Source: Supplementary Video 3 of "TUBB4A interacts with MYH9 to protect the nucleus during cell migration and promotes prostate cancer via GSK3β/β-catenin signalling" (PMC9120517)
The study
The authors study TUBB4A, a beta-tubulin, in human prostate cancer. They knock the gene out with CRISPR/Cas9 in cultured prostate cancer cell lines and test growth, movement and other cell properties, comparing with scramble control cells (same plasmid, no targeting guide RNA).

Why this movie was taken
It is the control half of a pair of movies of DU145 cells in a two-dimensional random movement assay; the other movie (Video 4) shows TUBB4A knockout DU145 cells. This file is the scramble control. The grey images are transmitted light with no fluorescent marker; single panel. The methods describe cells plated on a collagen-coated surface and left to attach, then imaged at 37°C on an automated microscope (20× field) every 30 min for 24 h; the 49 frames fit this. The legend says a 6-well plate under 5% CO2, the methods a 12-well plate. No clock or scale bar is visible in the frames shown.

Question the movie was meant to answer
How do control DU145 cells move and behave on a flat surface over a day, as a reference for cells without TUBB4A?

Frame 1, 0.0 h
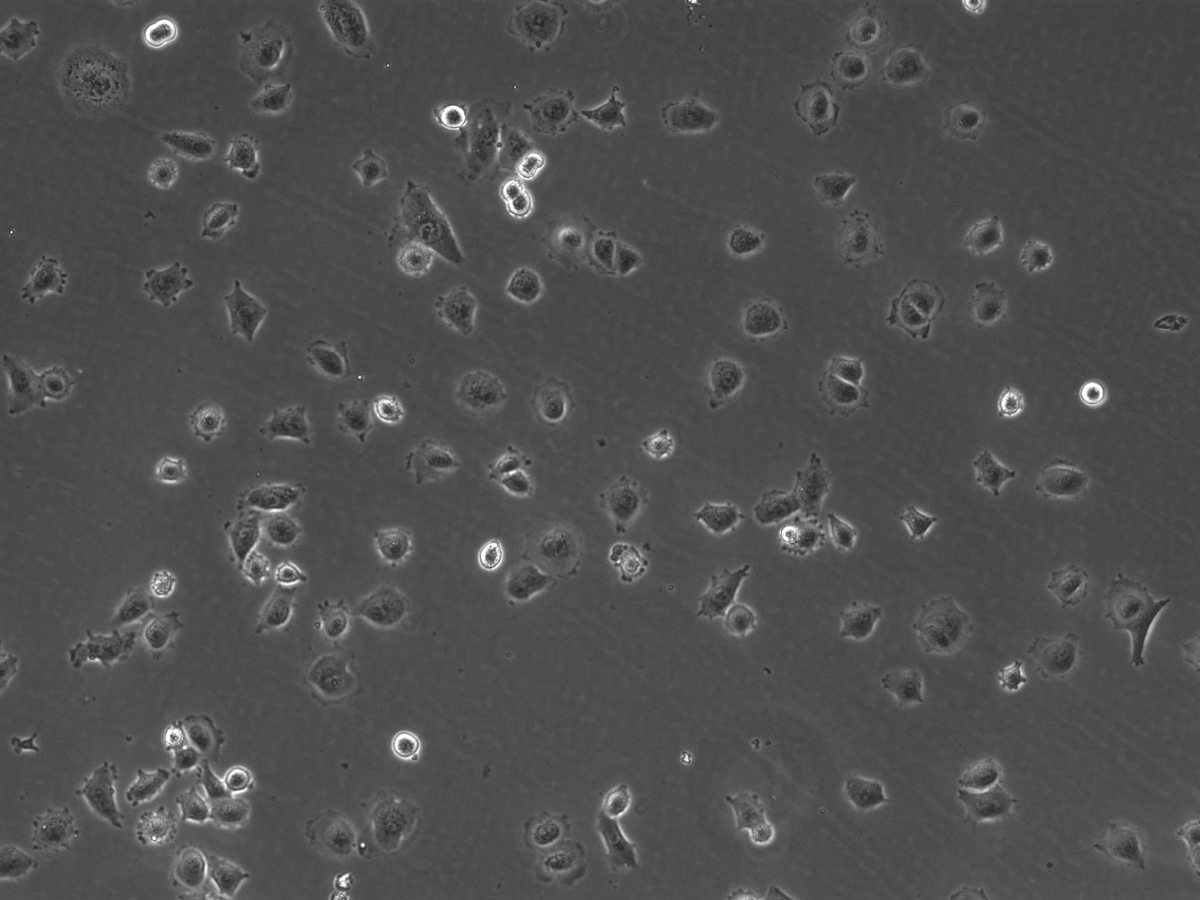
These are DU145 cells, an epithelial line from a human prostate cancer metastasis, crawling on collagen with TUBB4A intact. In crawling cells generally, integrins grip the collagen, actin polymerisation pushes the leading edge forward, and myosin II pulls the rear along. Microtubules, built from alpha/beta-tubulin dimers, help keep a cell polarised, carry membrane and adhesion components, and form the mitotic spindle. Losing one beta-tubulin could therefore affect both movement and division, and this control sets the baseline for each.

The population is attached but sparse, so most cells have free surface around them and only small groups touch. Most have flattened enough to look dark in phase contrast, with the nucleus visible in many. Short spikes and small ruffles ring many cells on all sides, suggesting they are probing the collagen without a settled front. A few are already elongated or drawn into a tail, as a polarised cell would be. Scattered round, bright cells have little spread contact; they could be in mitosis, still attaching or dying, and one frame cannot separate these. The tightly paired bright cells near the upper clusters are probably finishing division. Speed and persistence cannot yet be judged.

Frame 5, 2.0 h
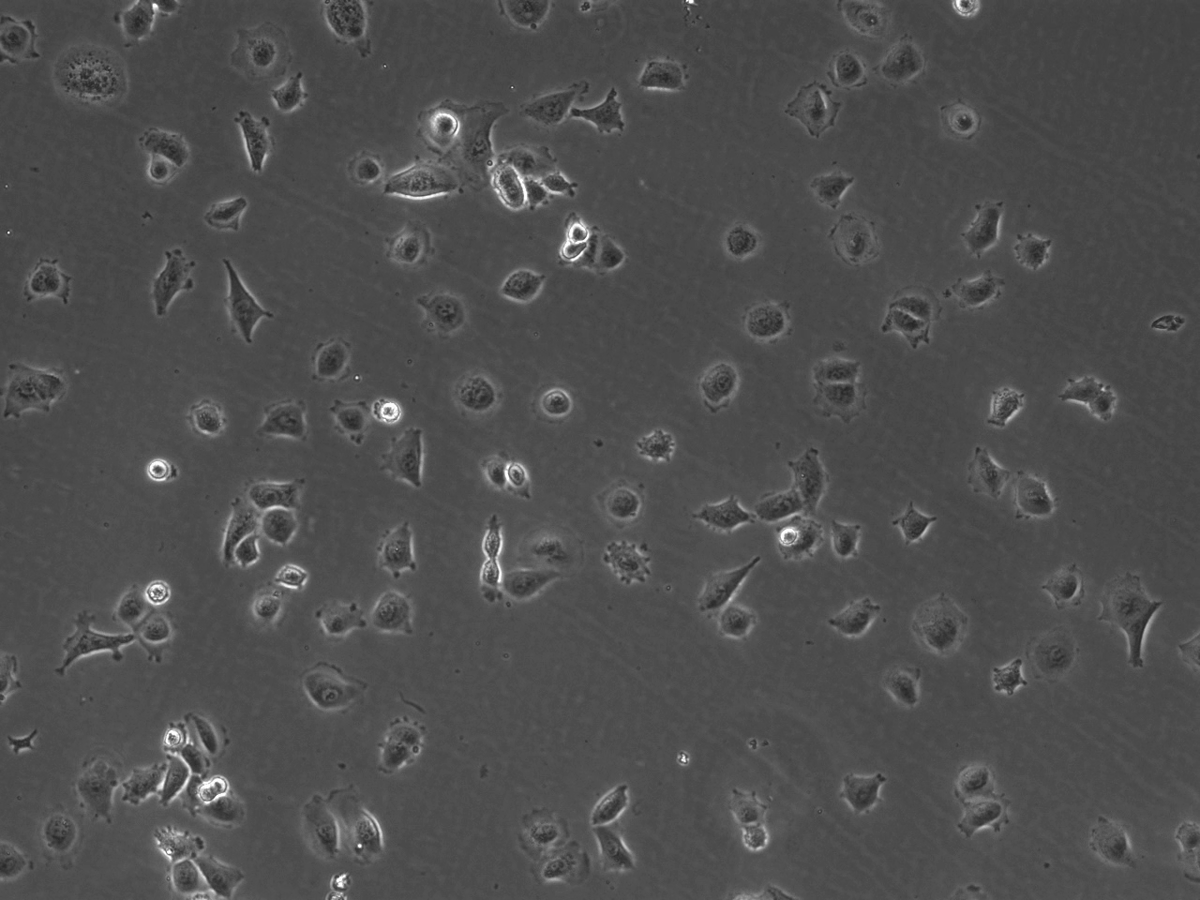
Several DU145 cells complete division here, so many of the bright, rounded cells were in mitosis. An isolated one at mid-right splits between 0 and 0.5 h, and its daughters have flattened while still touching by 2 h. Two others split by 1 h; one pair has since drawn apart but stays joined by a narrow waist, probably an intercellular bridge. A flat cell beside the upper-centre cluster starts rounding at 0.5 h, is a sphere by 1 h, indented by 1.5 h and a doublet by 2 h. Cleavage itself therefore takes one or two frames, the whole course from rounding to doublet about an hour and a half in that cell, and adhesion returns within about an hour or slightly more. One bright pair in that cluster spread into two cells, but the other now has a single oval outline, so its fate is still open.

Between divisions, migration is modest. A large cell near there swings round and leaves its neighbour, its ruffled side leading and its smooth rear probably contracting. Most others shift less than a cell length, remodelling their edges without a stable front.

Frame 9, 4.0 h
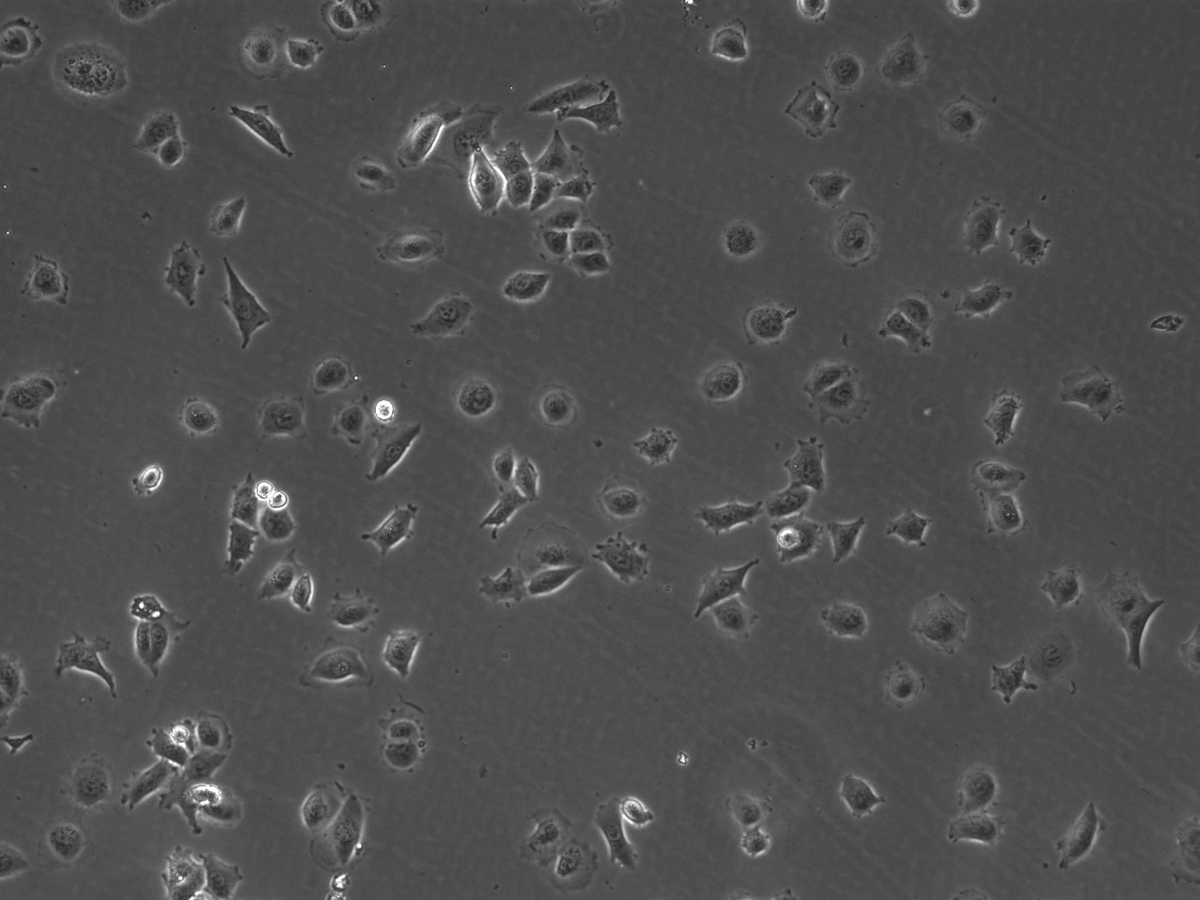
The DU145 cells keep cycling, and one division shows how daughters finally part. The waisted pair near the centre-left stretches into a long thin strand by 2.5 h. By 3.0 h the strand has parted and the upper daughter crawls off to touch another pair, leaving a short stub on its sister that is gone by 3.5 h. This strengthens the bridge reading; opposing traction probably helped break it. In the left cluster, a flat cell rounds by 3.0 h and is a bright doublet by 4.0 h, so mitotic rounding and cleavage take about an hour. The earlier doublet flattens into a four-cell island that now meets the upper cluster. The doubtful oval there shows two dark, nucleus-like bodies at 3.0 to 3.5 h and separates into two spread cells by 4.0 h, so it was a pair of daughters flattening side by side. Another bright sphere, beside a flat cell at mid-left, stays undivided, so delayed mitosis, poor attachment or death remains possible.

Movement varies widely: a cell near the top edge travels over a cell length, another joins the upper cluster, and many merely remodel in place. One lone cell extends a tail until 3.5 h, then retracts it, probably by actomyosin contraction.

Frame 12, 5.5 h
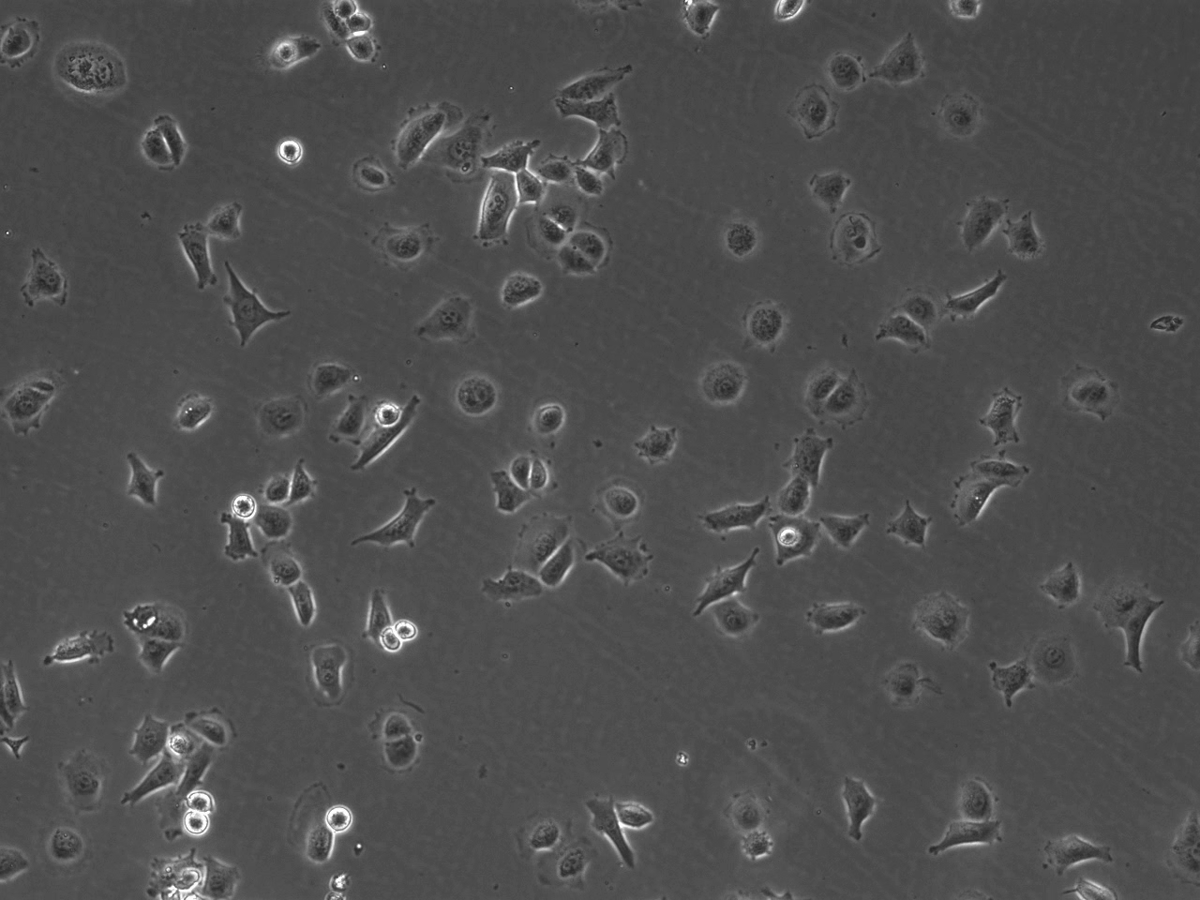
Division continues alongside migration, and one DU145 cell shows the whole sequence. An angular, spread cell right of the lower-left crescent-shaped cell rounds by 4.5 h, stays spherical at 5.0 h and is a tight doublet at 5.5 h. Probably it loosens its adhesions and stiffens its cortex so the spindle can work, then cleaves. Meanwhile a neighbour crawls over to touch it. In the left cluster, the 4.0 h doublet spreads into two flat daughters by 5.0 h, just as an adjacent flat cell rounds up. A sphere in a top-edge group cleaves by 5.5 h. In the lowest cluster, two bright spheres lie stacked at 5.0 to 5.5 h, but the lower one is probably a spread cell that has just rounded beneath an earlier doublet, so the pair should not be read as one new cleavage.

Brightness and shortening alone still mislead: a compact bright cell at far left flattens into a star without dividing, and a triangular cell below it contracts at 4.5 h, then re-elongates along a new axis, probably repolarising. The mid-left sphere remains undivided after 5.5 h, making ordinary mitosis unlikely. Near the centre-left, a lone cell now holds a broad ruffled front and trailing tail, a clearer polarity than most neighbours show.

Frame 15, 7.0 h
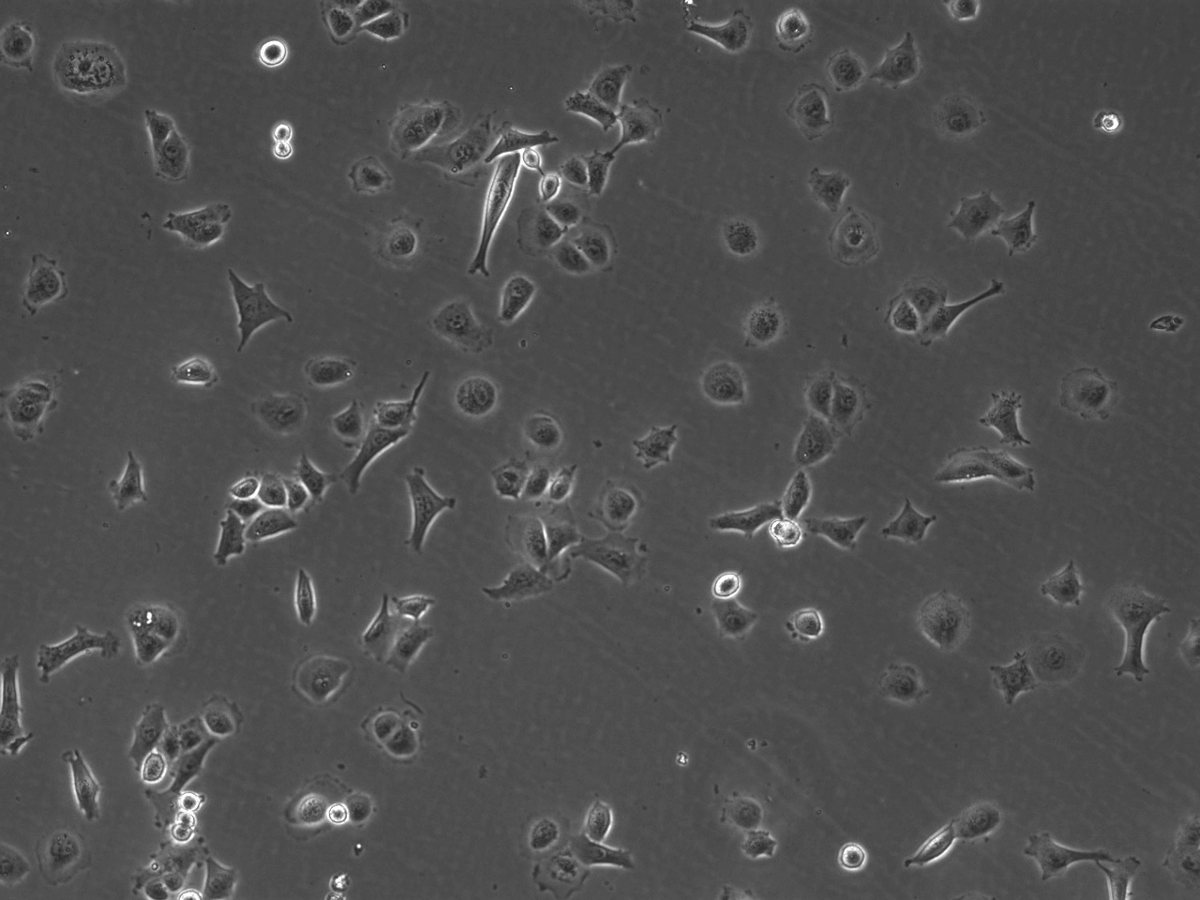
The DU145 cells divide while those between divisions keep changing shape and contacts. In the left cluster, the flat cell that rounded by 5.0 h splits at 6.0 h, and both daughters have spread by 7.0 h. The isolated sphere at upper left cleaves at 6.5 h. A sphere further down becomes lobed at 6.0 h, probably cortical blebbing during cytokinesis, and one daughter has flattened beside its bright sister by 7.0 h. Other spread cells round up by 7.0 h, including a spindle-shaped cell right of centre within 30 min, probably entering mitosis. The long-undivided mid-left sphere spreads as one cell by 6.0 h, arguing against death.

Polarity is short-lived: the lone cell with a ruffled front loses its trailing tail by 6.0 h and re-extends along another axis, while a rounded flat cell at lower left becomes a spindle between 6.5 and 7.0 h. Below the left cluster, two touching cells part; one joins the cluster. A bright sphere appearing near the right edge at 6.5 h is probably floating, so its later displacement should not count as crawling.

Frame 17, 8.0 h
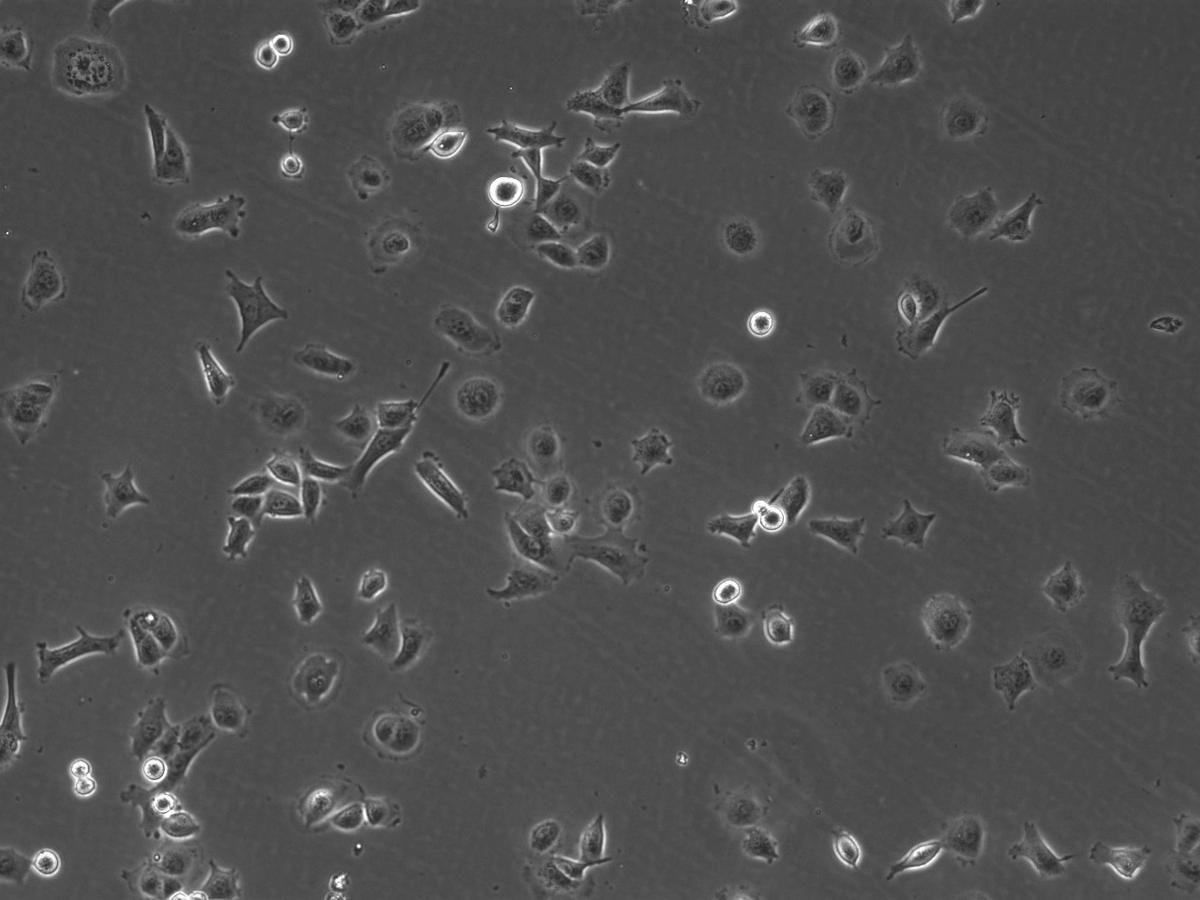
Mitotic entry now overrides cell polarity in several DU145 cells. The long spindle cell in the upper cluster first thickens toward one end while its tail thins, and by 8.0 h it is a large bright sphere with a thin tail remnant still attached. It is probably entering mitosis, though no cleavage is visible yet. At lower left, another spindle cell rounds by 7.5 h and is a doublet by 8.0 h, so an elongated migratory shape does not prevent prompt division. An isolated flat cell right of centre also rounds by 7.5 h but stays undivided.

The upper-left doublet's daughters separate along a fine strand while beginning to flatten, probably still sharing a bridge; the sphere above them has now split. Right of centre, a spread cell that carried a small round body on top rounds into a large sphere by 7.5 h with the small body at its side, so this unequal pair is two separate bodies rather than a lopsided cleavage. The spindle-derived sphere below it is still undivided, whereas a third rounded cell nearby is already putting out edges again, so rounding does not always commit a cell to division.

Between divisions, a lone three-armed cell near the centre-left becomes a spindle on a new axis. The right-edge sphere disappears by 8.0 h, supporting weak attachment or floating.

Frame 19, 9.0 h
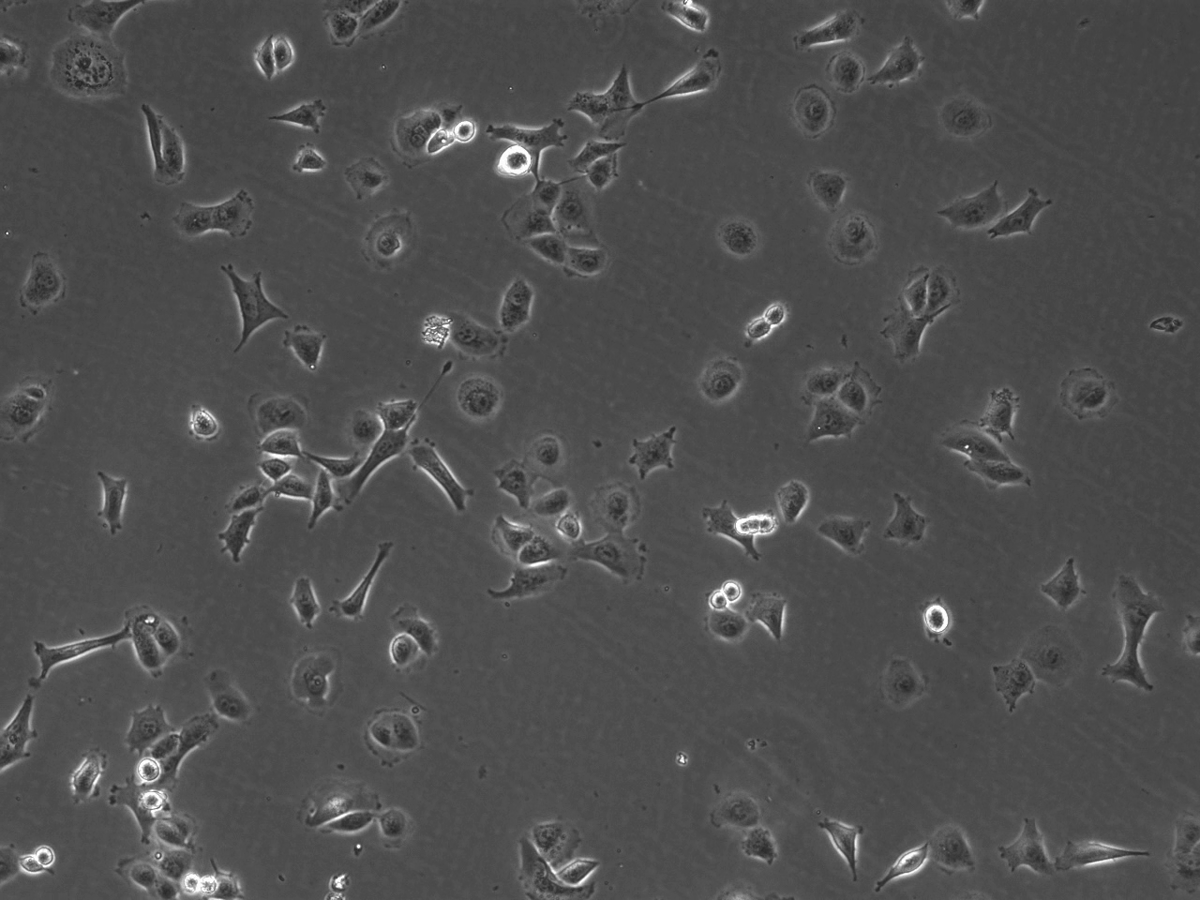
Mitosis resolves in several DU145 cells that were only rounded before. Right of centre, the isolated sphere cleaves by 8.5 h, about an hour after rounding, and the former spindle cell is also a doublet by 8.5 h, about an hour and a half after it rounded. The large sphere beside the small round body gives way to three similar bodies at 8.5 h, which fits cleavage next to that body, although they close into a row by 9.0 h and the daughters cannot yet be told apart. In the upper cluster, a cell that became a sphere by 8.5 h is two bodies at 9.0 h, and the sphere at the lower-left corner is a doublet. The upper-left sisters lose their connecting strand by 8.5 h and spread, consistent with bridge abscission, while the lower-left doublet also flattens. A flat cell at lower right rounds within 30 min and is still undivided. The largest upper-cluster sphere loses its tail remnant and shifts against a neighbour, but has not divided after an hour.

Migration depends on both extension and release: a compact cell below the left cluster becomes a long spindle, whereas a cell on the right withdraws its long tail between 8.5 and 9.0 h. A granular, fragmented body first appears below centre at 8.5 h and jumps many cell lengths by 9.0 h; it is probably a drifting dead cell, not a migrating one.

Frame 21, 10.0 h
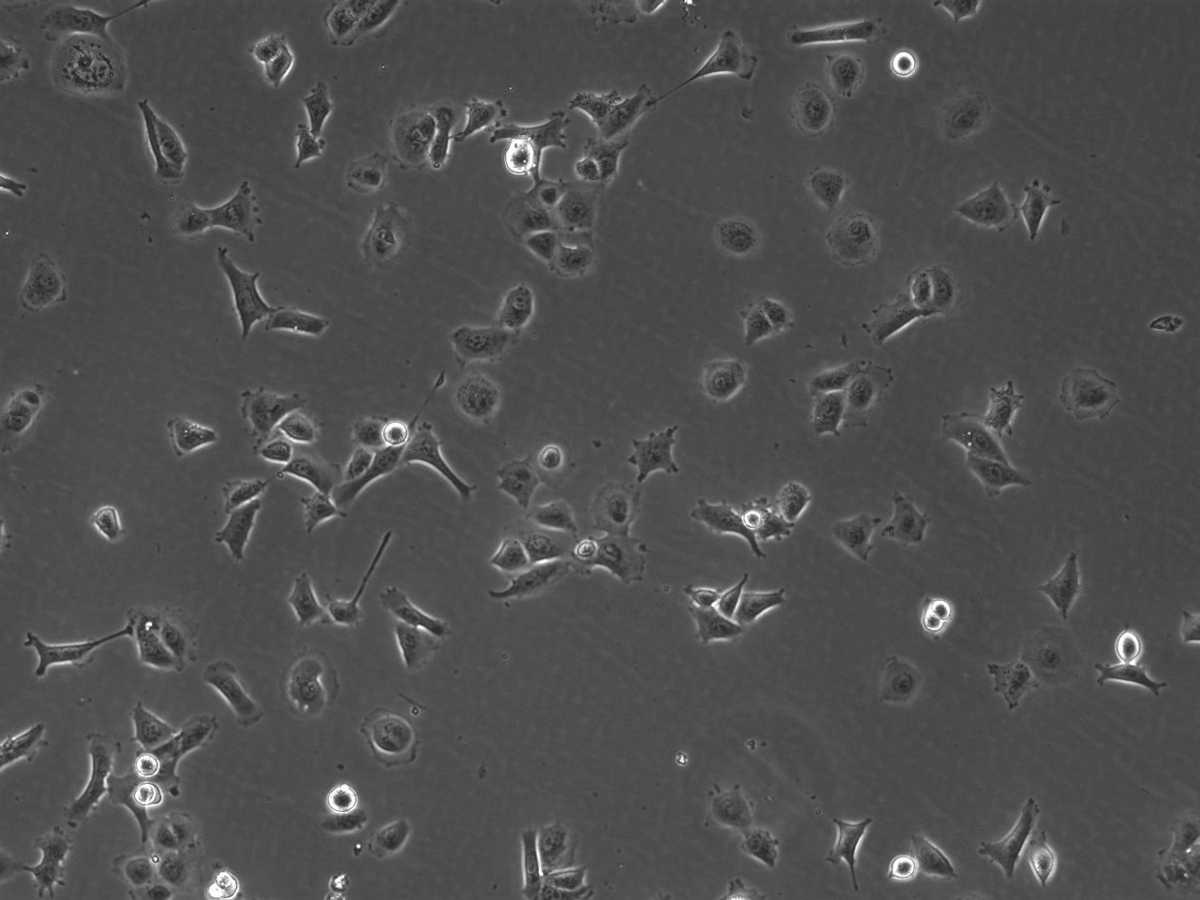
Many DU145 cells now enter mitosis while earlier divisions finish. The flat cell at upper right, a spindle-shaped cell at lower right and a cell in the left cluster have become bright spheres by 10.0 h; the first two round up largely between 9.5 and 10.0 h. None of the three has cleaved, so mitosis is probable but unproven. The lower-right sphere from the last interval becomes a doublet, and the isolated sisters right of centre have flattened side by side. The large upper-cluster sphere remains undivided about two hours after rounding, suggesting mitotic delay or damage rather than ordinary division.

Front and rear are poorly coordinated in some migrating cells. The spindle below the left cluster gathers its body at one end, leaving a long thin tail, probably still gripping the collagen. At upper right of centre, another cell advances while its tail stays attached to neighbours. The granular body jumps again by 9.5 h, supporting drift.

At far right, a dumbbell shape proves to be probably two cells end to end: the broad upper one rounds into a bright oval within 30 min, while the lower one stays flat beneath it. The flat partner keeps its own outline, so this is rounding of one cell, probably mitotic, and not a division of the dumbbell.

